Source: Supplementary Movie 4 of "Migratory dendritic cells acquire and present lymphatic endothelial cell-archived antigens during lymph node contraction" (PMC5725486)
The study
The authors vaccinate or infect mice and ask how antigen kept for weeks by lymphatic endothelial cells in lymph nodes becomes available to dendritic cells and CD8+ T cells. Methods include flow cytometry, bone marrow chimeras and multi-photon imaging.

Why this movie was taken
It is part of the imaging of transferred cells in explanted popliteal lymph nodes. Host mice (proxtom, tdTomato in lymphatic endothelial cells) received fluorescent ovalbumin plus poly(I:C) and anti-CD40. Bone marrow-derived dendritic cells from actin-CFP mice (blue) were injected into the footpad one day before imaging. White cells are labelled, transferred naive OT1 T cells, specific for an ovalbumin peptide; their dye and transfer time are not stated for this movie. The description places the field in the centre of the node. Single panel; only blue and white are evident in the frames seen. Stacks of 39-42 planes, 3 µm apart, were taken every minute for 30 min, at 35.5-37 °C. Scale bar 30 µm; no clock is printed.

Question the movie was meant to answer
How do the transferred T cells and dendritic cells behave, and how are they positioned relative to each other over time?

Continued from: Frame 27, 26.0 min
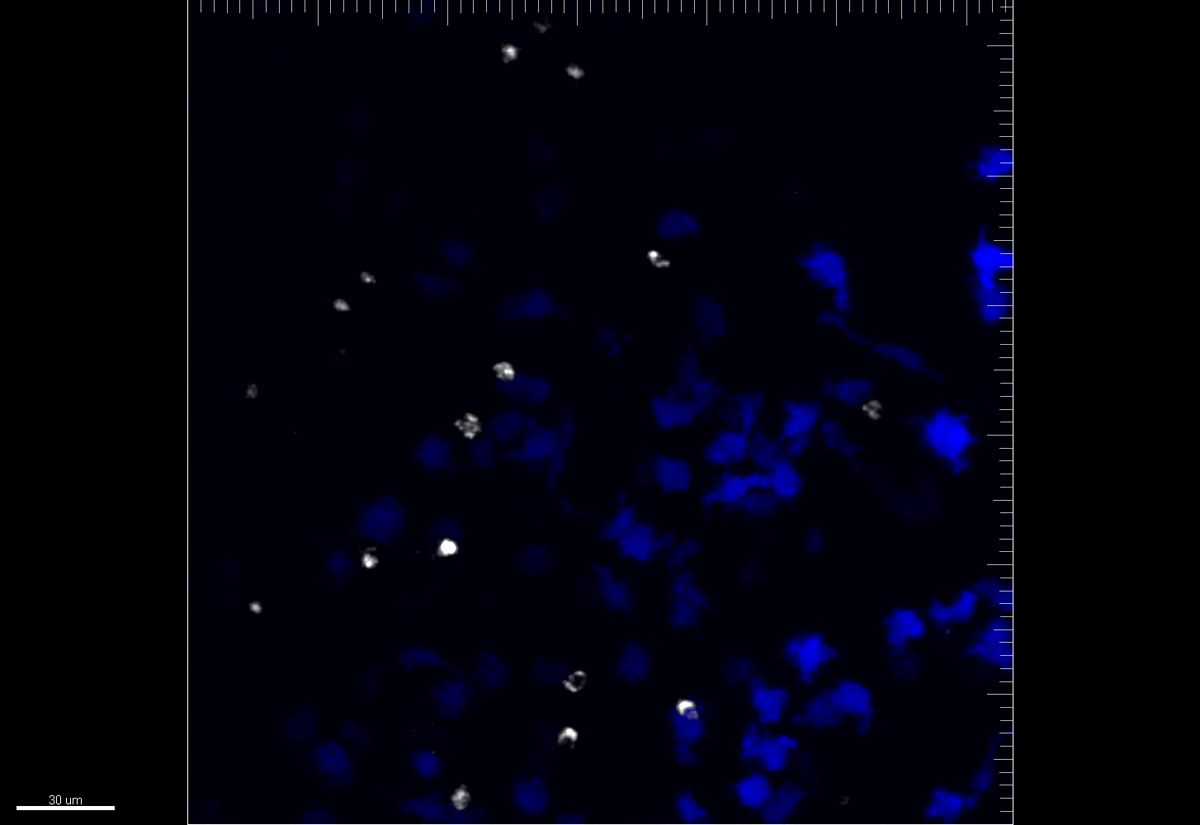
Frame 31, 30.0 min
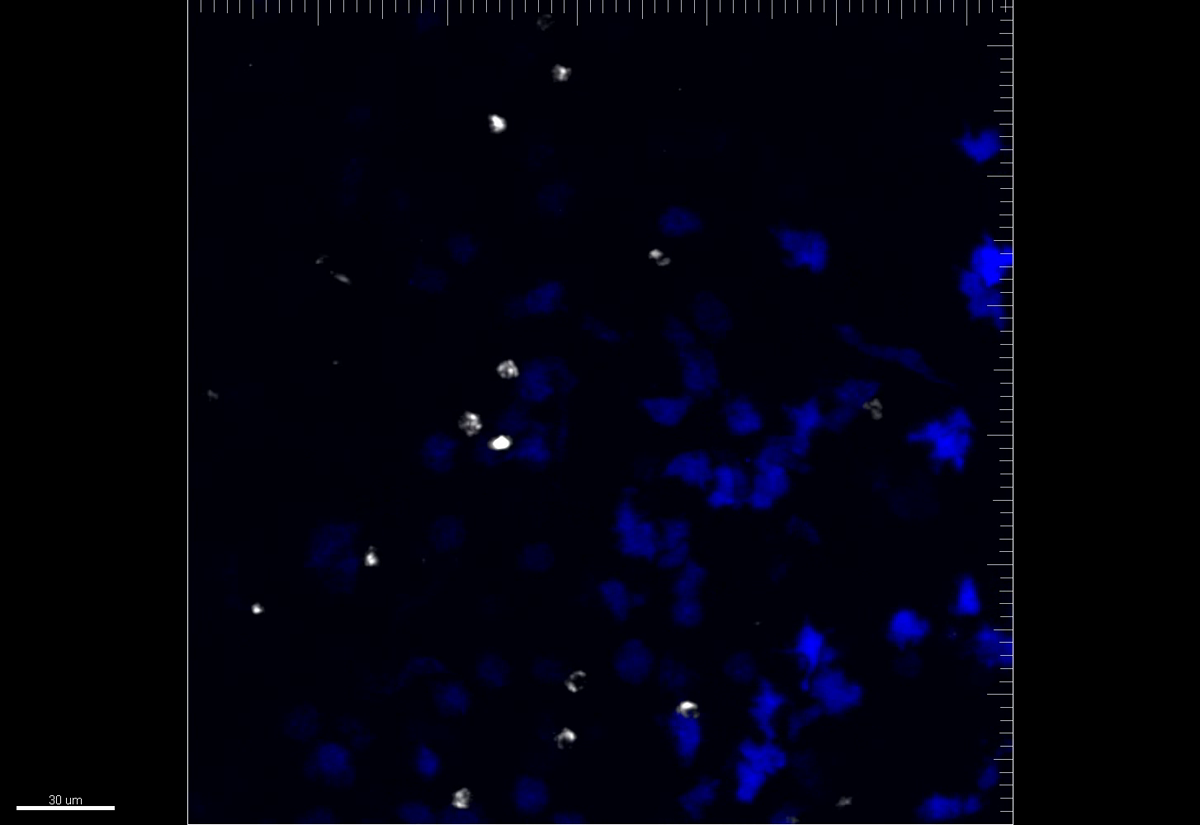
The OT1 population ends with a mobile minority amid arrested cells, but membership has changed. The brightest T cell kept running after its brief stop, covering about 35 µm in four minutes at 7–11 µm per minute, a typical naive T cell search speed. It now lies against a faint DC near two still T cells, but the movie ends too soon to tell capture from scanning. The T cell that had been still for the first 20 minutes moved about 22 µm, passing about 15 µm from a second and then accelerating to 9 µm per minute; that second one has itself crept about 8 µm since 22 min. Some arrested cells can therefore resume crawling. The pair that had converged dimmed to slivers, probably leaving the imaged depth.

The long-held OT1 cell has stayed on its DC for 30 minutes, supporting adhesion, though peptide recognition remains unproven. Another still T cell keeps a faint DC within a few micrometres as that DC spreads and turns beside it. A third, at first without a CFP+ neighbour, now has one against it, yet was no more mobile before than after.

The DC–DC approach was transient: the brighter DC retracted its trailing process and crept about 9 µm away. Overall, DCs remodel constantly, but T cells are equally still with or without a visible CFP+ partner, leaving unlabelled host cells or poor T cell motility possible.

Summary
In lymph nodes, DCs display peptides while naive T cells crawl past and sample them, stopping if their receptor is triggered. Here CFP+ DCs injected into the footpad a day earlier had gathered densely on one side of the field, with OT1 cells mostly outside the cluster. DCs remodelled throughout, extending and retracting processes, with some slow crawling. Most OT1 cells barely moved, apart from about 5 µm of shared drift over 30 min. One broke loose by 8 min, and by 22 min four were crawling. Another, nearly still for 20 min, set off by 26 min and reached 9 µm per minute, so arrest can be reversible. The brightest reached 7–11 µm per minute by the end, within the naive search range (average above 10 µm per minute, PMC4865483), so the explant supported migration. Its pauses were brief: it apparently scanned a DC around 14–16 min, stopped by another DC and T cell around 22–24 min, and lay against a faint DC at 30 min, outcome unseen. One OT1 cell stayed with a reshaping DC for 30 minutes, consistent with adhesion.

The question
Partly answered. DCs continually reshape and creep, while OT1 cells split into an arrested majority and a mobile minority. Most OT1 cells stay outside the DC cluster. About five of twelve lastingly slow or still T cells lie beside a CFP+ cell, often a faint one, which is no more than their placement among these DCs would give by chance. One pair keeps a bright DC in contact from 0 to 30 min and is the best candidate for a stable contact. A second T cell held position throughout, but a gap of 1–3 µm opened as its DC turned beside it, so that association is less convincing. Encounters by the mobile cell resolved within minutes (14–26 min). T cells without a visible CFP+ partner are equally still, so arrest cannot be attributed to these DCs. Projected depth, unlabelled host cells and the absence of a no-antigen comparison prevent conclusions about antigen transfer or recognition.

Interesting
First, several still OT1 cells lose 40–80% of their dye signal over 30 min and some become crescent-shaped, whereas the brightest crawler stays smooth and loses about a third in 16 min. They may be unhealthy, dying or inside unlabelled phagocytes. Bleaching surely contributes, since CFP also falls by about a third, and it may explain most of it; the newcomer had also spent less time in the imaged volume. Low to moderate confidence; a death reporter, a T cell calcium reporter and labelled macrophages would help.

Second, many OT1 cells form a loose band beside the DC cluster at 0 min, and much of it remains at 30 min. They might be following a vessel, stromal tract or zone boundary. Low confidence with so few cells; labelling vessels, fibroblastic reticular cells and B cell follicles, then comparing nodes, would test it.

Third, a weak T cell signal overlapped a reshaping DC from 0 to 17 min, but it stayed within about 3 µm of one spot while the DC withdrew. It lay outside the DC's main body by 19–20 min, faded by 21–22 min, and only flickered there later. That argues against cargo carried by this DC. It could be a stationary T cell remnant, a cell mostly below the imaged depth, or material the DC left behind. Moderately confident that it did not travel; 3D tracking with membrane and lysosome markers could tell what it was.

